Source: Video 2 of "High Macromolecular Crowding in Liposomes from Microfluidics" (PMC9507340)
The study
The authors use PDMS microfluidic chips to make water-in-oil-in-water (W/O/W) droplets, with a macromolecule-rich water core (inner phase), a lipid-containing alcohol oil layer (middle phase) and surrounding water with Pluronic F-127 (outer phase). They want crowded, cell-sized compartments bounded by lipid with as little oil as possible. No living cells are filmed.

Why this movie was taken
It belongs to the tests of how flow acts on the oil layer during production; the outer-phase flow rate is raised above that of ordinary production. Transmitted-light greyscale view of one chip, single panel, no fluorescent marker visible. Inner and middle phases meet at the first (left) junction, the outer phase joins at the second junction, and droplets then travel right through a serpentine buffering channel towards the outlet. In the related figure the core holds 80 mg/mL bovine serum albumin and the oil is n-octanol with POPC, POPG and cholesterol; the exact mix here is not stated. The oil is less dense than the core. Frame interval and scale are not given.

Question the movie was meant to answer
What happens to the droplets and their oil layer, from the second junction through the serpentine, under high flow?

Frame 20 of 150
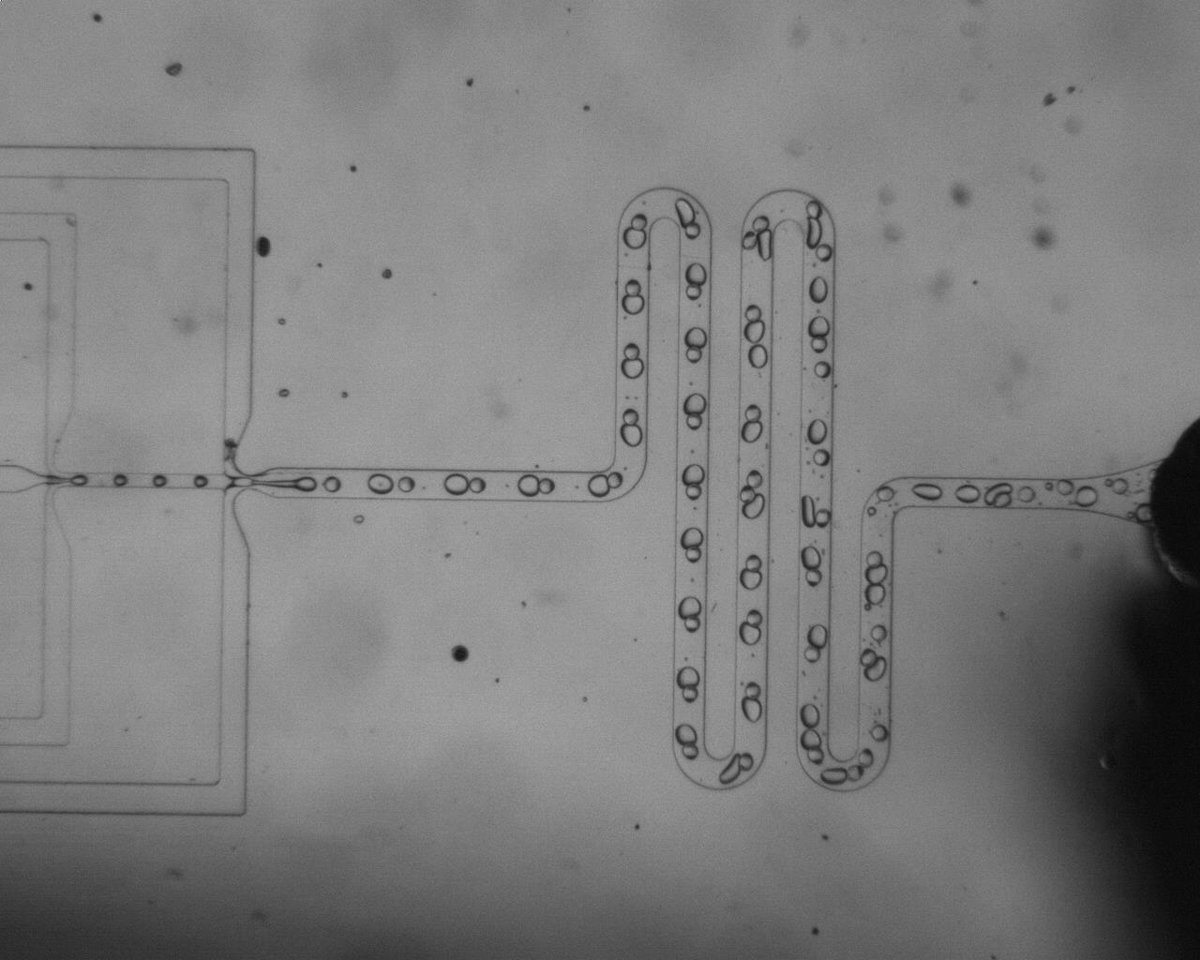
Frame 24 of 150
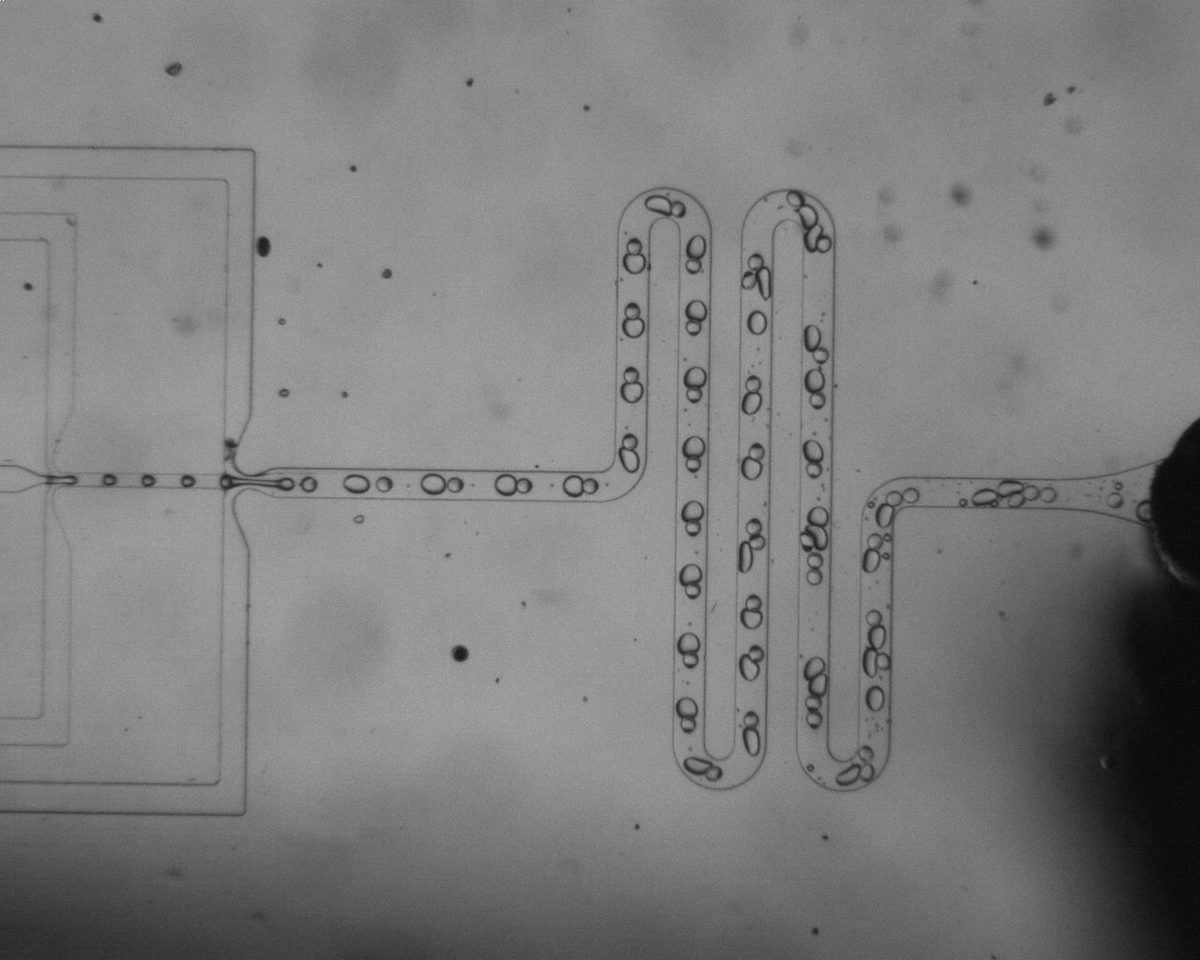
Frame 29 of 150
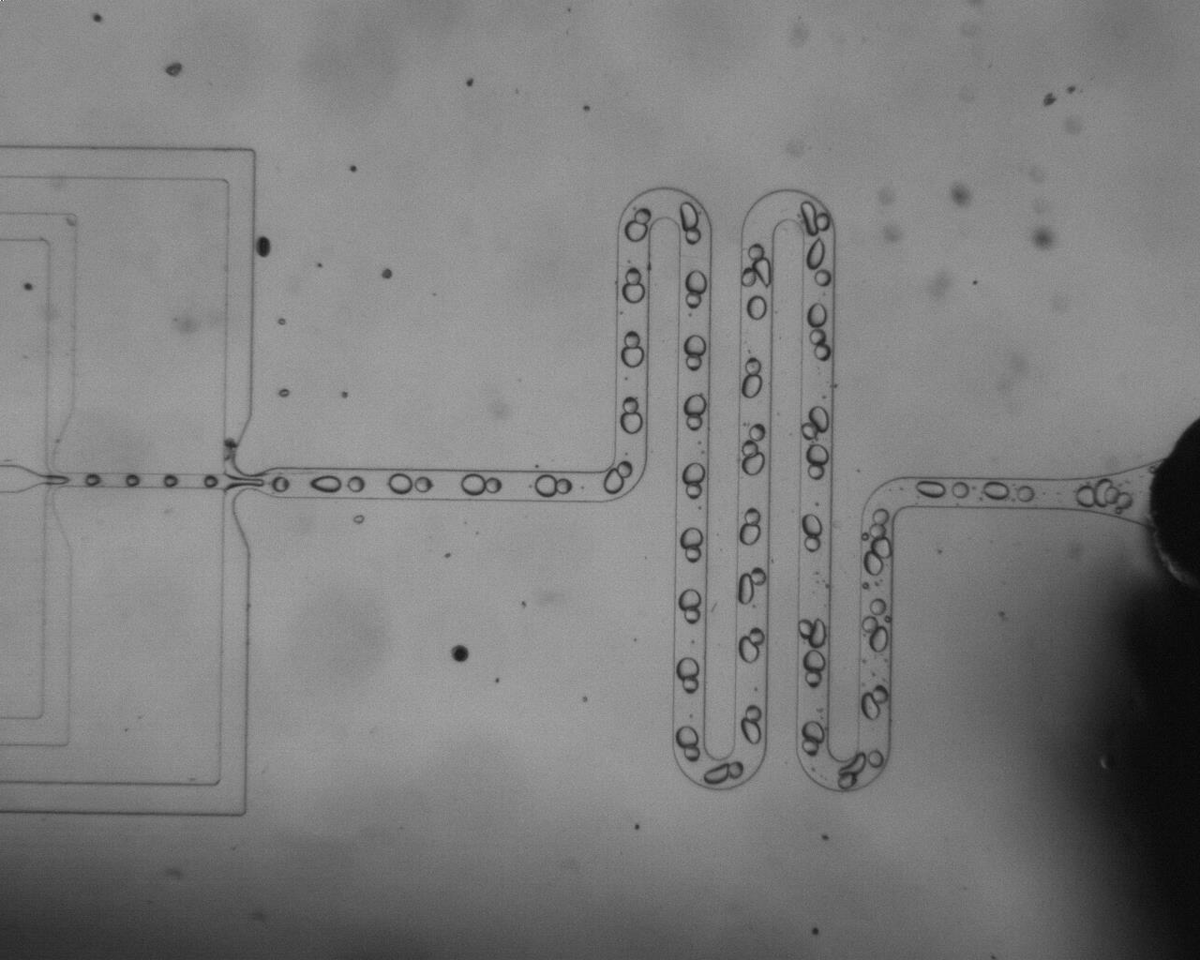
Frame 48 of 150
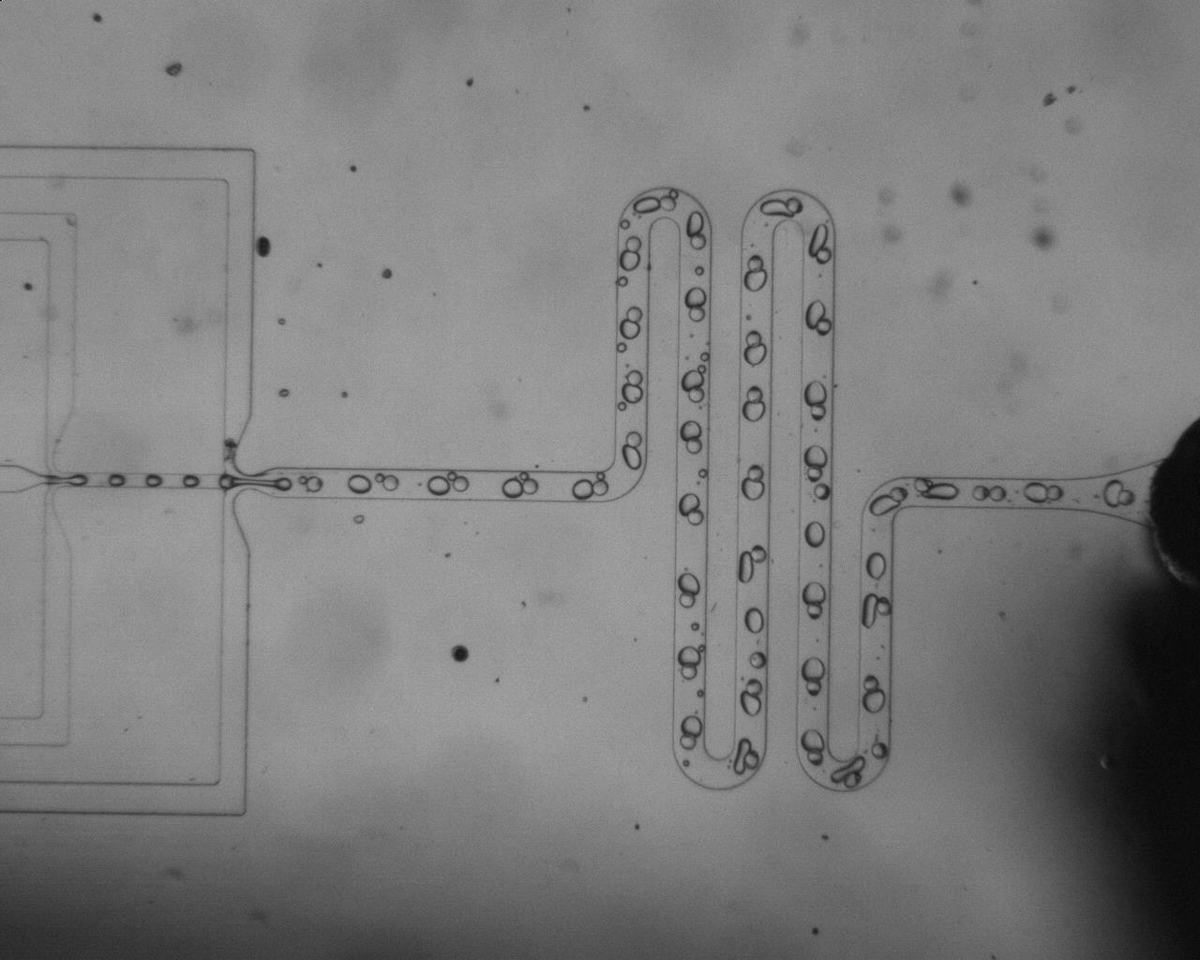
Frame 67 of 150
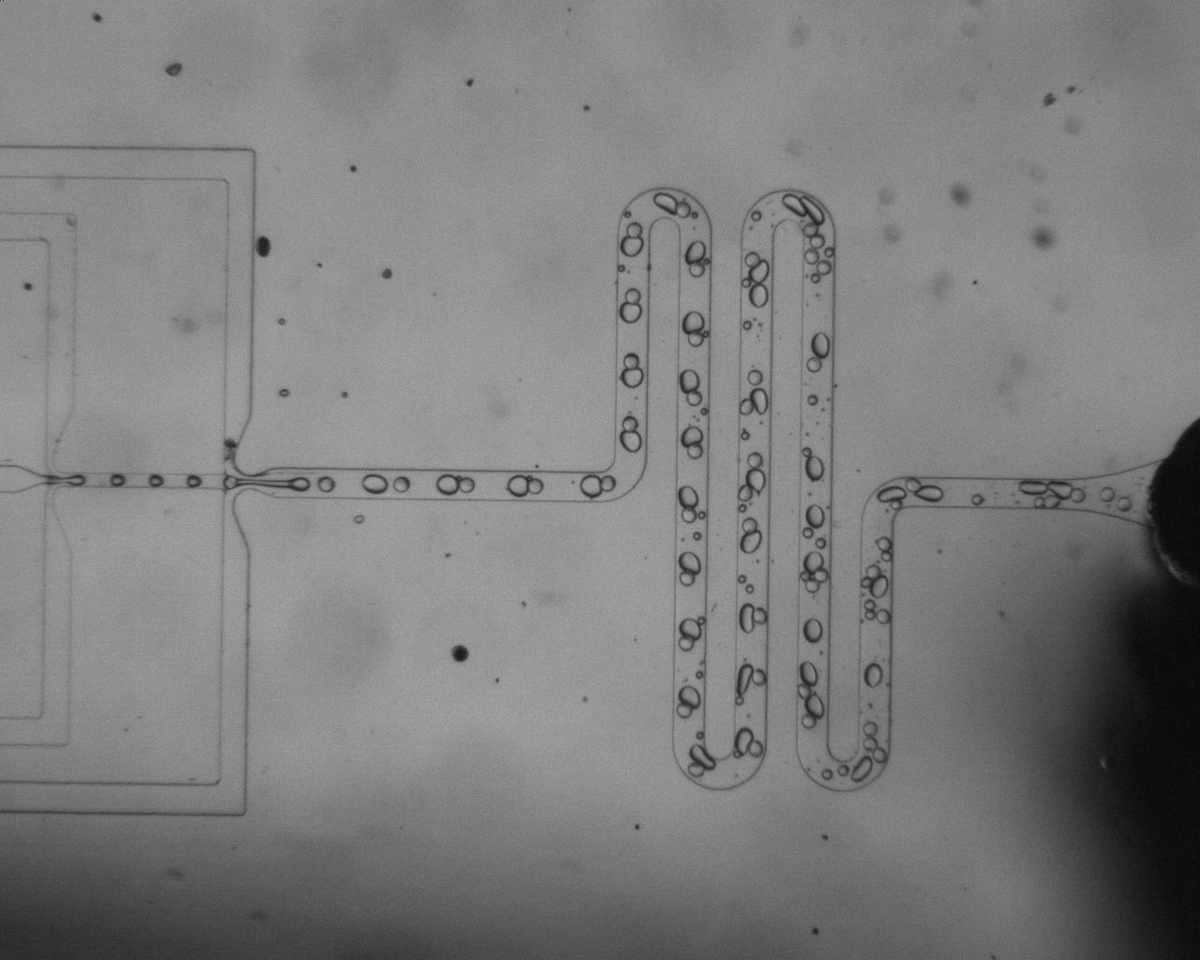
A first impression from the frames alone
A dark leading crescent follows travel direction and weakens when satellites are shed. Seen: core-sized partners of clean doublets have a dark cap on the face pointing downstream. It points up in legs carrying flow up and down in legs carrying flow down, which argues against fixed oblique lighting as the only cause. The notes find it paler in triplets. Established: surplus octanol can form a one-sided pocket on cores in related emulsions (PMC4735860). Inference: it may be residual oil swept to, or left at, the front, although the last oil link at birth appears to be behind the core. If so, the untidy shedding mode may strip cores more completely than the orderly mode.

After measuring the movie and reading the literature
Stripped droplets wear a dark cap in front
Water cores that have just lost most of their oil show a dark cap, probably leftover oil, on the face pointing downstream, and this cap is thin in cores born with a small extra droplet, a mode that alternates with a change in droplet make-up already present upstream.

The movie cannot show what the cap is made of: nothing is labelled, flow is never stopped, and single drops could not be followed. It can show where the cap is and when.

At high outer flow each droplet separates just after the second junction into a leading water core and a trailing oil body. In the serpentine the core's dark side is up where flow is up and down where flow is down (up/down darkness 64/11, 13/56, 61/15, 18/41). Fixed lighting cannot do that. In Video 1, at ordinary flow, front shading stays fixed to the image. The cap grows along the straight channel and is present before core and oil body touch.

Production alternates between clean doublets and droplets with a small satellite born behind the core. In the last part of the straight channel a long front run is seen in 43 of 47 clean cores, and a short one in 39 of 39 satellite cores. Earlier, 22 of 78 satellite cores still have a long run. So the first reader's second point also holds, as an association in one movie.

I first read this as one portion of oil, either kept in front or lost as the satellite. Further tests weaken that. Before the second junction, cores are already larger in satellite mode: mean area exceeds 216 px2 in 55 of 61 such frames, against 8 of 77 others. The trailing oil bodies are smaller, by more volume than a satellite holds. The upstream surplus of core volume is about one satellite, and several satellites look like a piece of the core at birth. The two modes therefore differ in make-up from the start. The satellite may contain core fluid, and its shedding need not be what thins the cap. Within a mode the relations are weaker, and some are absent.

The best-supported account is leftover octanol gathered at the leading pole, with its amount following a periodic change upstream. Oil identity, the force moving it, and the origin of the rhythm remain untested; the rhythm may also be aliased by the frame rate.

The source paper says oil lags, reports residual oil and occasional satellites, and shows evenly ringed vesicles after collection. It does not mention the cap or the modes in what I read. A leading octanol pocket is known from slow confined flow (PMC13102286). What remains is a smaller cap, after the main oil has left, that depends on birth mode. Dyes for oil and core, with upstream size recorded, would decide between the accounts.

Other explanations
1. Shared oil budget (satellite carries the oil that would form the cap): about 25%. For: graded relation, also within satellite cores; volumes of the same order. Against: upstream core size and oil-body size differ between modes by as much or more.
2. Satellite is a fragment of the larger water core, perhaps oil-coated: about 50%. For: upstream volume surplus of about one satellite; pale ring at birth. Against: rim darkness of 62-64 grey levels in small isolated bodies does not distinguish oil from coated water; within satellite mode, upstream core area does not predict satellite signal (rho 0.01, 61 frames).
3. Fixed oblique lighting: contributes, but cannot reverse with flow or depend on mode; as main cause 4%.
4. Pressure or refraction from the trailing oil body: cap precedes contact and most satellite-mode cores in contact lack it; 4%.
5. Off-centre core in a continuous shell rather than a discrete lens: not separable at this resolution; still more oil in front.
6. Lipid, protein or surfactant aggregate at the front: not excluded, about 10%.
7. Small body is oil, large body is the core: disfavoured by following cores through the junction; 2%.

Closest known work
PMC13102286 (opened in passages): octanol 'pocket' accumulates at the leading edge of W/O/W drops flowing slowly in a confined channel and is absent at high speed. Same: octanol at the front of a moving core. Left as new: a second, smaller cap after the main oil body has left, in a movie labelled high flow, varying with birth mode.
PMC4735860 (opened in passages): side octanol pocket splits off; about 1 um octanol satellites occur occasionally; no link to travel direction in the passages read.
PMC9507340 (source, opened in passages): residual oil and occasional satellites, not linked.
PMC7782531 and PMC13014223 (search openings only): flow vortices inside droplets; solvent and mechanical dewetting.

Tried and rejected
My first reading, one portion of oil either kept as cap or shed as satellite, was demoted after measuring upstream cores and oil bodies. Other results against a simple reading: no within-mode cap/satellite relation in late no-satellite cores; no relation of upstream size to cap (rho -0.08) or satellite signal (0.01) within satellite mode, although within no-satellite mode larger upstream cores have shorter front runs (-0.44, 74 frames); 22 of 78 early satellite cores still show a long front run; poorer separation in legs 1 and 4. The mode sequence repeats about every 4-5 frames, but the frame interval is unknown and the rhythm may be aliased; same-frame upstream comparison is strongest at lag 0 (r 0.82) and falls to -0.7 at two frames either way. The first watershed merged satellites and cores; the 305-340 px bin of a check is affected by the thread in the background; the first satellite sizing failed. A check's first panel missed the channel. Volume estimates depend on assumed blur.

